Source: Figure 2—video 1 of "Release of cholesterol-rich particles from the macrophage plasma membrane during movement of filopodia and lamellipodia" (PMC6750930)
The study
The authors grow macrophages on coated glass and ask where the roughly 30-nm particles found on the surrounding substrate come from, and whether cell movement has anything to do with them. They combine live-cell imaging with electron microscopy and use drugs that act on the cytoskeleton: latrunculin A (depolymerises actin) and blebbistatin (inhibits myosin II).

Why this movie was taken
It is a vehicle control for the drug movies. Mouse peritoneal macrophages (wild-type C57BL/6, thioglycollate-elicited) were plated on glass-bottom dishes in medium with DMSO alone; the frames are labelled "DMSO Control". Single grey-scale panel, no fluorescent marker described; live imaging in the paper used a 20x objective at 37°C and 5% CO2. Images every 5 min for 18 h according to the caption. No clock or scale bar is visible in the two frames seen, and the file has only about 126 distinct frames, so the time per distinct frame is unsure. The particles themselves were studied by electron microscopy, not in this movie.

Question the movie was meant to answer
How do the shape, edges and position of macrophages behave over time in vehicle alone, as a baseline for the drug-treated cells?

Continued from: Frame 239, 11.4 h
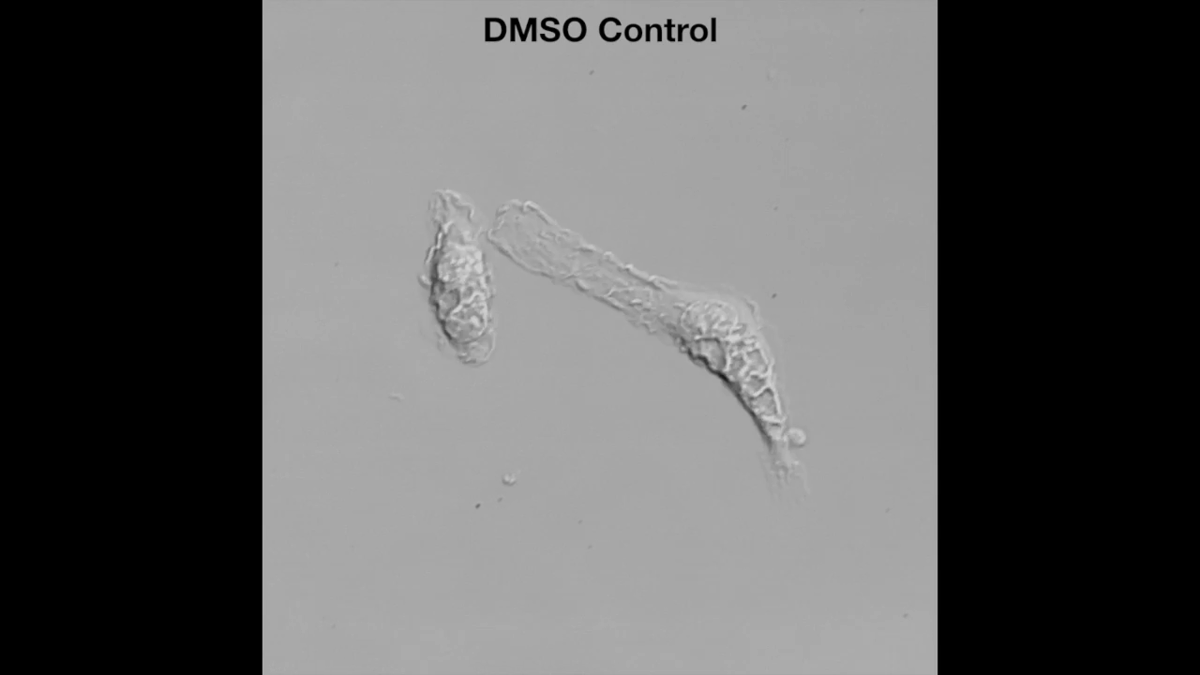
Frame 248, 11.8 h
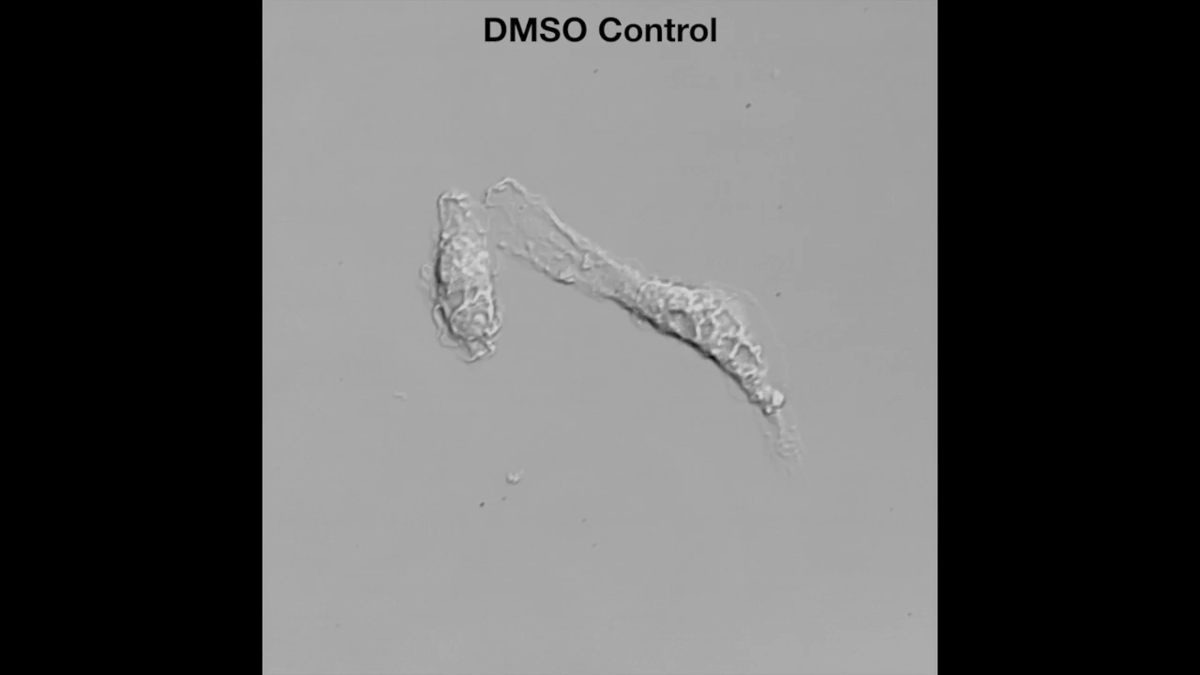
The larger macrophage draws its body up toward the neighbour while its arm holds, so the swing back now looks more like directed crawling. The organelle-rich body moves at a nearly steady pace throughout, keeping up the speed it reached just before, and this shortens the arm because its tip gains far less ground. Probably myosin II tension pulls the body along adhesions under the arm as those at the opposite end weaken.

The arm's tip loses its ruffled rim at 11.5 h but keeps a faint sheet, then rebuilds ruffles mainly on its outer corner, which by 11.8 h has edged forward alongside the neighbour. Contact may be suppressing protrusion on the facing side, though this front has switched off elsewhere without contact.

The trailing end follows but remains joined to a shrinking, streaked sheet, so release is still incomplete. The knob folds in against this end and travels with it, favouring a bleb or membrane fold over loose debris.

The smaller macrophage stays put, replacing a smooth lobe at one pole with curled ruffles.

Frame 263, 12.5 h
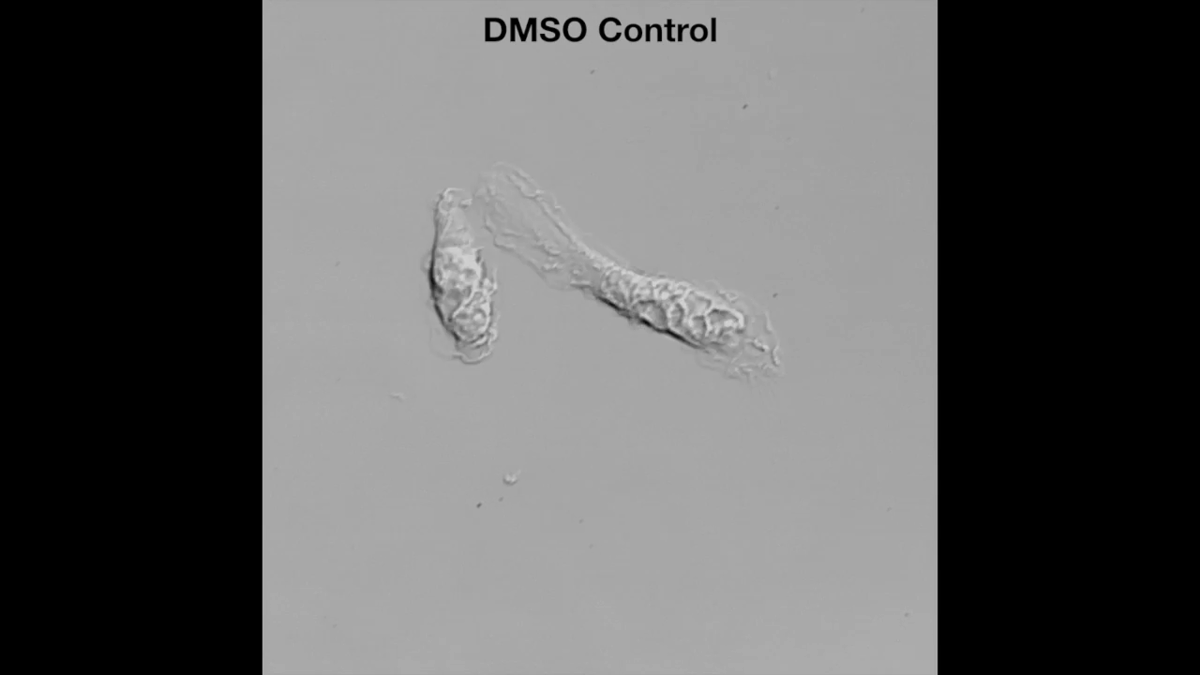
The larger macrophage finally gives up its outermost rear foothold, but rebuilds a protrusive edge there instead of becoming a simple tail. The streaked sheet draws in steadily, leaving bare-looking glass by 12.5 h. From 12.4 h the same end widens into a ruffled sheet, probably as old adhesions yield to myosin II tension and actin assembly restarts closer to the body. Any 30-nm particles left on the vacated glass would be invisible here.

The organelle-rich body keeps moving toward the neighbour, while the arm tip gains little, so the cell shortens. The arm's sheet broadens alongside the neighbour, with contact still unresolved, before its raised rim becomes fainter at 12.5 h. The knob is no longer distinct after 12.2 h, probably absorbed into the body, though detachment is possible.

The smaller macrophage thins at one pole and gathers its contents toward the other. Its outlined compartments stand out more clearly, favouring vacuoles. The round cell seen only at 12.3 h was probably floating past.

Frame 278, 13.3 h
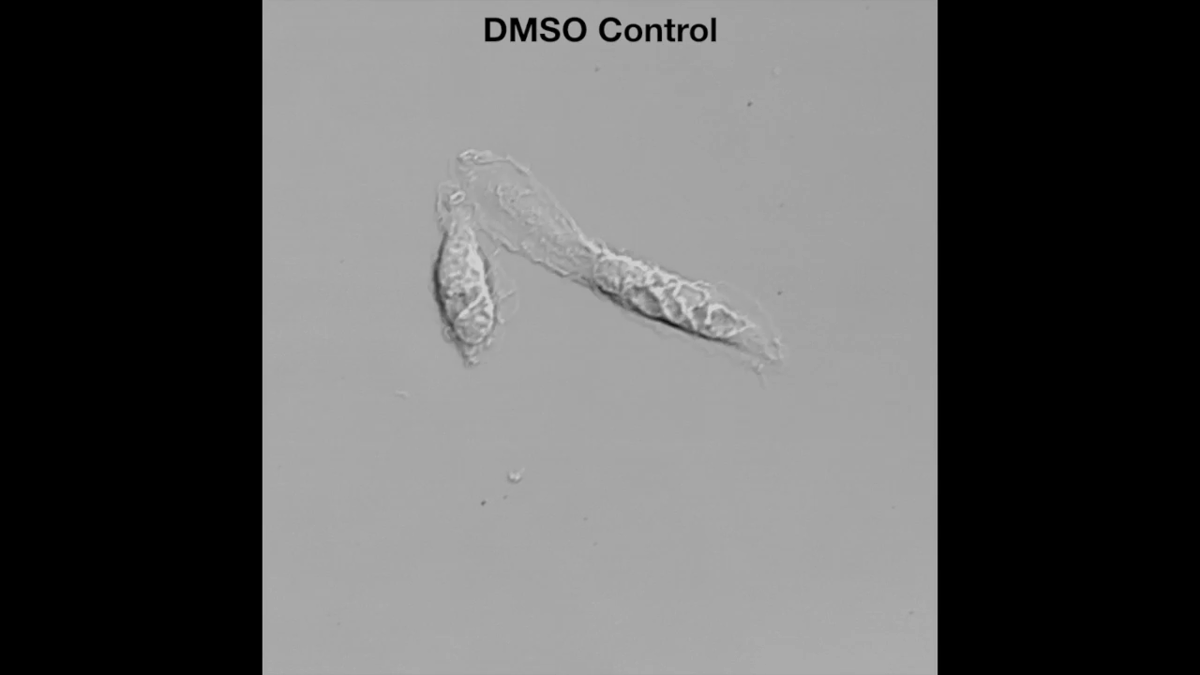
The larger macrophage now puts its protrusion into the arm, which fans into a broad, thin lamella around its neighbour's near pole, while its rear holds rather than releasing further. The ruffled rim returns by 12.8 h and the tip gains most ground by 13.1 h, probably through renewed Arp2/3-driven actin assembly over adhesions already under the arm. The front of the organelle-rich body creeps forward but its back barely moves, so the cell stretches. By 13.3 h the rear sheet has lost most of its ruffles and tapers, with its tip still in place, suggesting that protrusion has faded there before adhesion.

The lamella edge reaches or overlaps the neighbour yet keeps spreading, which weakens my suggestion that contact suppresses protrusion on that side.

The smaller macrophage ruffles strongly at this near pole, and its contents extend back toward it while the opposite pole narrows to a point. It has repolarised its shape but hardly relocated.

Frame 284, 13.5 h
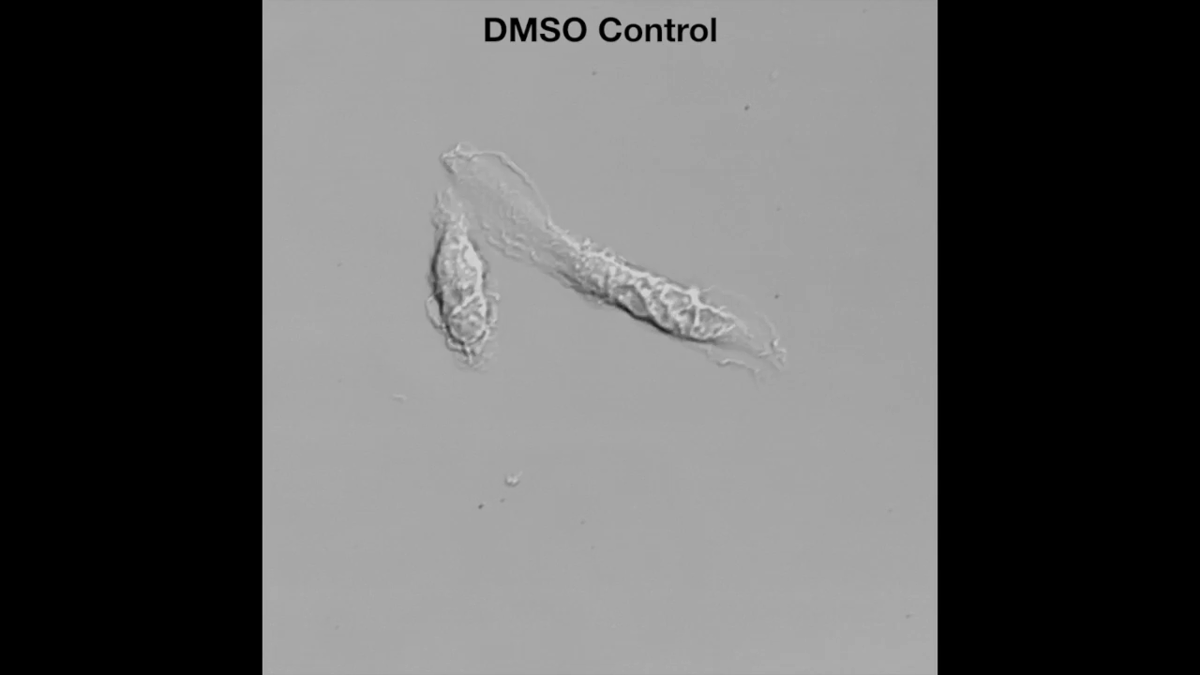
The larger macrophage now lets its body follow the lamella that fanned out earlier, while its rear stays anchored. The tip advances a little past the neighbour's near pole, and the outer margin bulges into a smooth, rimmed sheet by 13.5 h. Organelle-rich cytoplasm moves into the neck of the arm, mostly after 13.4 h. The back of the body shifts less and the rear tip holds, so the cell is still stretching. Probably new adhesions under the lamella now bear myosin II tension that the rear adhesions still resist. Small ruffles return along the rear sheet, so the loss of protrusion there was only a pause.

The smaller macrophage shifts its ruffling to the pole away from its neighbour: a thin fan appears there at 13.4 h and becomes a curled fringe by 13.5 h. Its near pole loses its large curled ruffles and draws back slightly, leaving a gap from the lamella tip. Contact could have favoured this, but the cell has also switched poles alone, and its body barely moves.

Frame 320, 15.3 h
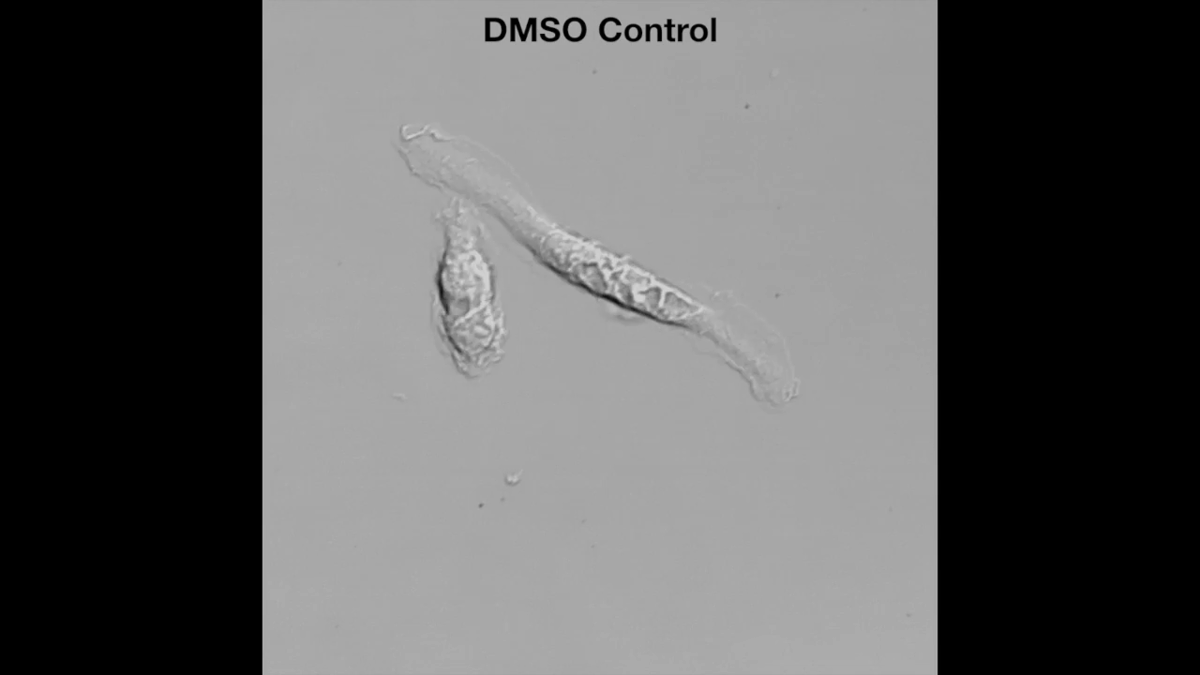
The larger macrophage lengthens into a two-fronted cell, because its supposed rear protrudes again while the body keeps inching toward the arm. The rear tip advances mainly from 13.5 to 14.4 h, then holds as a thin, organelle-poor sheet with a ruffled end. The arm's tip gains little until about 14.1 h, then pushes steadily past the neighbour's near pole. Probably actin assembly drives both ends against firm adhesions, leaving the organelle-rich body under opposing tension. My earlier reading of directed crawling was therefore too simple: the rear still acts as a competing front. The arm's raised flank loses most of its ruffles by 15.3 h but keeps a faint margin, again suggesting retained sheet.

Blurred objects beside the rear at 14.7 h are gone by 15.0 h and were probably floating past, not shed by the cell.

The smaller macrophage throws up curled ruffles near the lamella at 13.8 h, then loses most of them. It shifts only slightly, so nearby contact, still unresolved, triggers no clear retreat.

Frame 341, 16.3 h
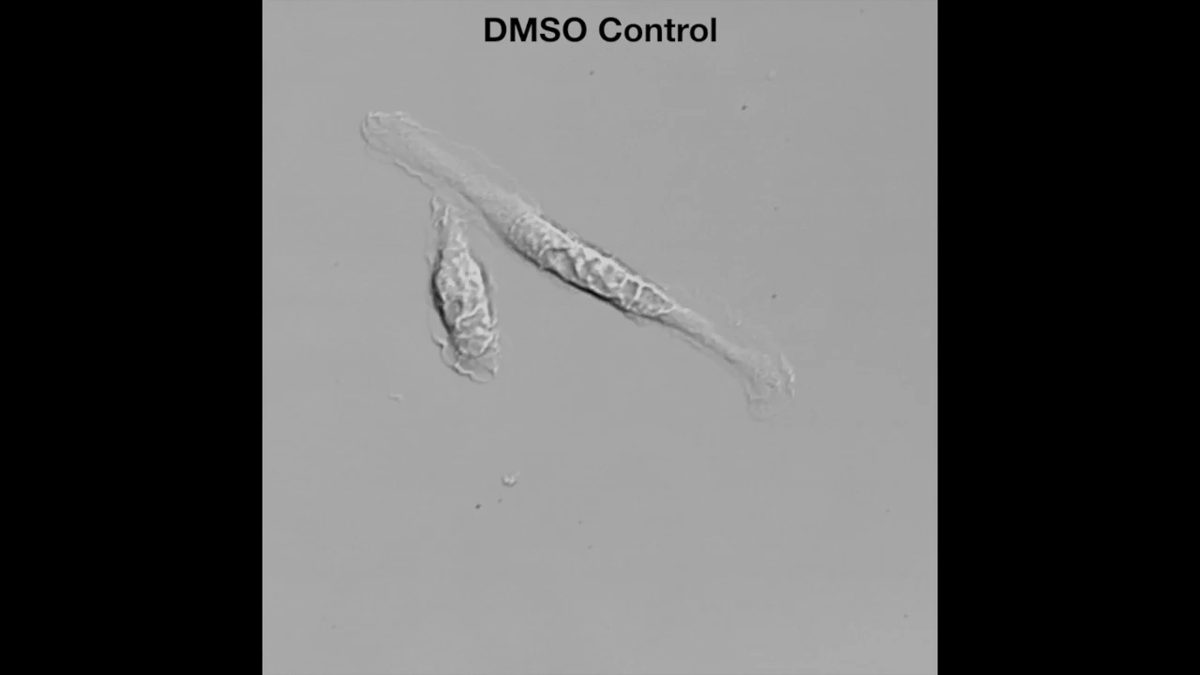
The larger macrophage tips further toward the arm, with the body leading most of the way and the front surging only at the end. The arm's tip, already past the neighbour's near pole, creeps until about 16.1 h, then jumps farther by 16.3 h as a thin sheet with a ruffled rim. The organelle-rich body begins shifting the same way after 15.6 h. Probably myosin II draws it along adhesions already under the arm, before a burst of actin assembly extends the front.

The rear tip holds, so its neck is drawn out into a narrow strand ending in a ruffled pad. This end is under stretch yet still attached and protruding, and the cell has again not released its rear. The outlined compartments keep their arrangement throughout and travel with the body, further supporting vacuoles.

The smaller macrophage ruffles at both poles, ending with a wider thin fringe at the far one. It barely moves, even with the lamella sliding past beside it.

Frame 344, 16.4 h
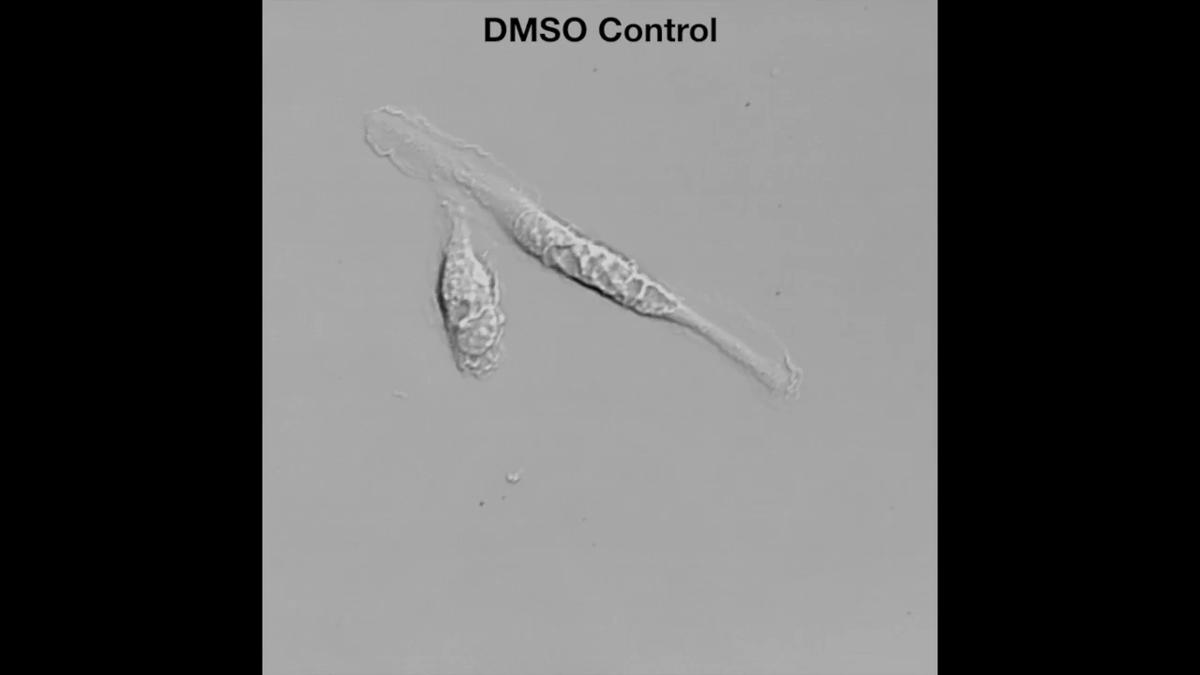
The larger macrophage rearranges its edges without moving: its surge toward the arm has stalled, and both tips and the organelle-rich body hold position once a small shift shared with the surrounding debris is discounted. Ruffling moves along the arm's margins, with a raised rim now running down the flank away from the neighbour, so actin assembly is probably spreading the lamella sideways over existing adhesions.

At the rear, the broad pad collapses into a slender, raised strand, with ruffles confined to its end and a faint margin alongside. The tip has not retreated, so this again looks like loss of lateral protrusion rather than release, although some of the pad may have been drawn in.

The smaller macrophage loses the smooth, thin fringe at its far pole, which is replaced by tightly curled folds close to the body. Probably the sheet lifted and folded back where adhesion was weak. Its near pole narrows, and the cell stays put.

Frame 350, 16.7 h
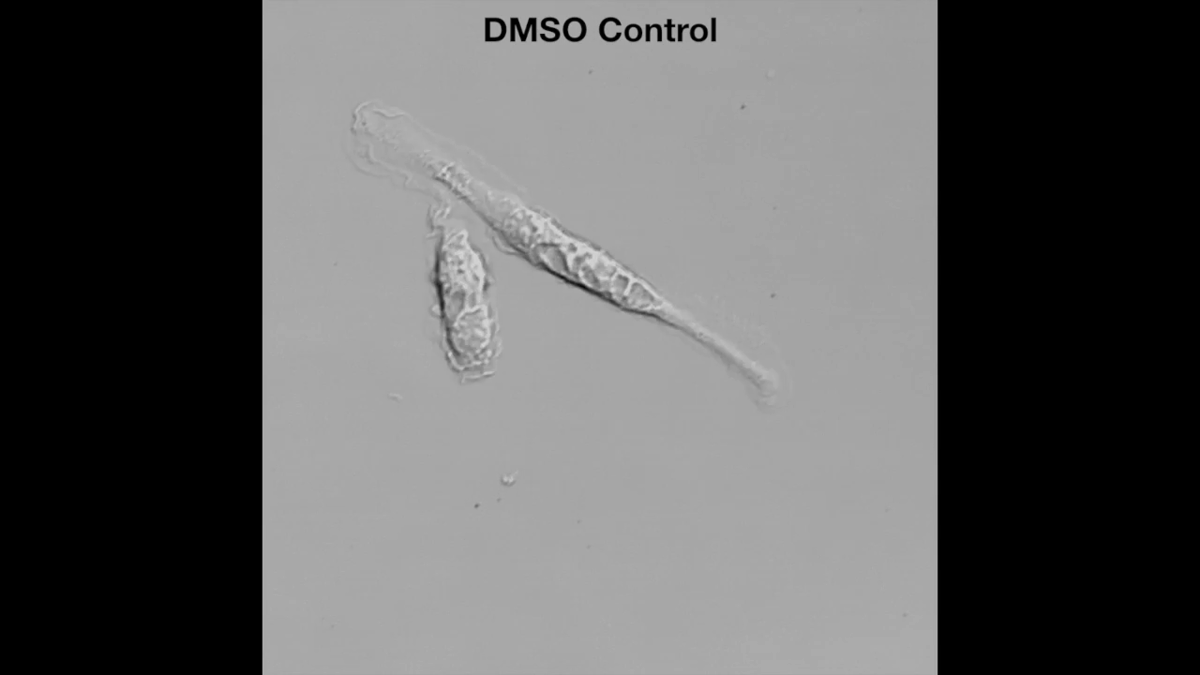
The larger macrophage resumes its shift toward the arm, and for once its rear yields a little as well. The arm tip pushes forward and a faint, flat sheet widens on the side facing the neighbour. The organelle-rich body, with its outlined compartments in the same arrangement, moves the same way mainly after 16.6 h. Probably adhesions under the spread lamella now carry myosin II tension. A raised, granular patch grows in the arm's neck; it could be organelles moving forward or ruffles folding over the top of the cell. The arm's flank loses its raised rim by 16.7 h but keeps a faint margin.

The rear end swaps its ruffles for a small, smooth fan by 16.6 h, then draws back slightly. The fan's faint edge persists, suggesting partial slippage rather than release.

The smaller macrophage rebuilds curled ruffles at its near pole, close to the lamella, while its tapered neck there shortens into a blunt end. It stays put.

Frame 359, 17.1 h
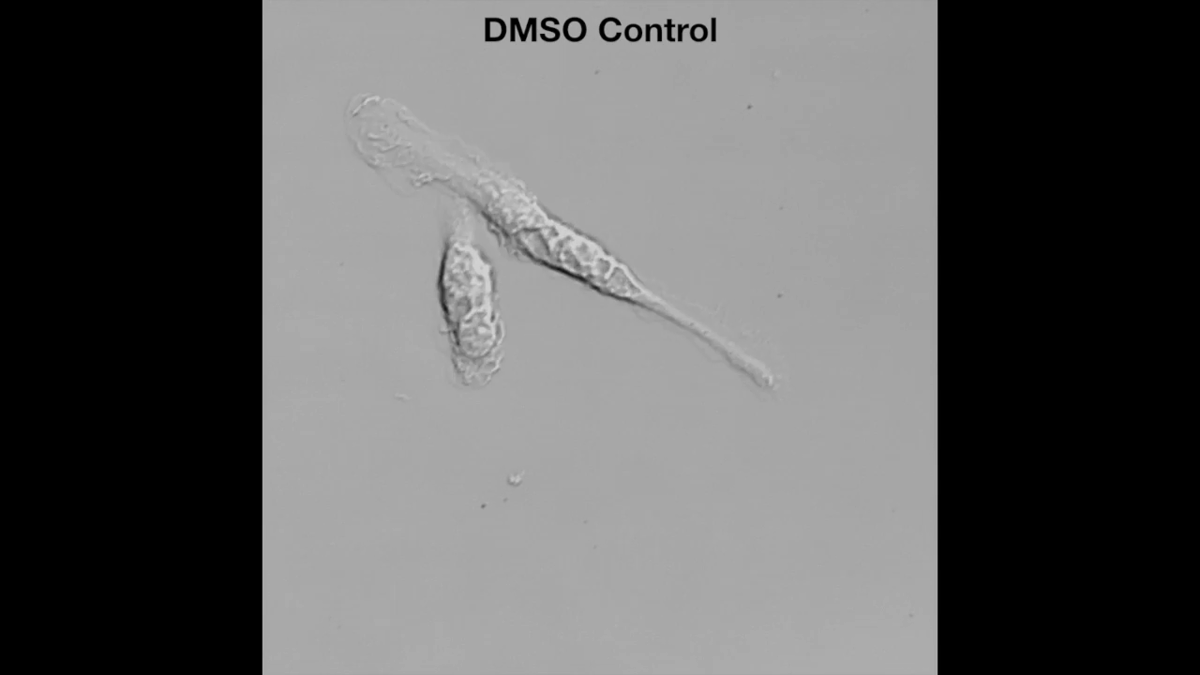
The larger macrophage pulls its body up behind the arm, and the body now gains more ground than either tip. After discounting a drift shared with the debris, the organelle-rich body moves steadily toward the arm with its compartments in unchanged order, while the arm's tip advances less and slows after 17.0 h. Probably myosin II tension is acting through adhesions already under the lamella. The rear loses its small fan by 17.0 h and its tip draws back slightly, but a long, thin strand still tethers it. Fine streaks stand on the glass beside this strand, where the rear sheet had spread. They are probably retraction fibres, which migrating cells leave behind retracted lamellipodia and trailing edges (PMC11081009).

The granular patch in the arm's neck becomes curled folds at 16.9 h and is largely gone by 17.1 h, so it was more likely surface ruffling than organelles moving forward. New folds then rise within the leading lamella and around the front of the body, showing that actin remodelling continues.

The smaller macrophage replaces its near-pole ruffles with a smooth, faint sheet and builds a ruffled pad at its far pole. Its contents shift slightly that way, a weak bias away from its neighbour.

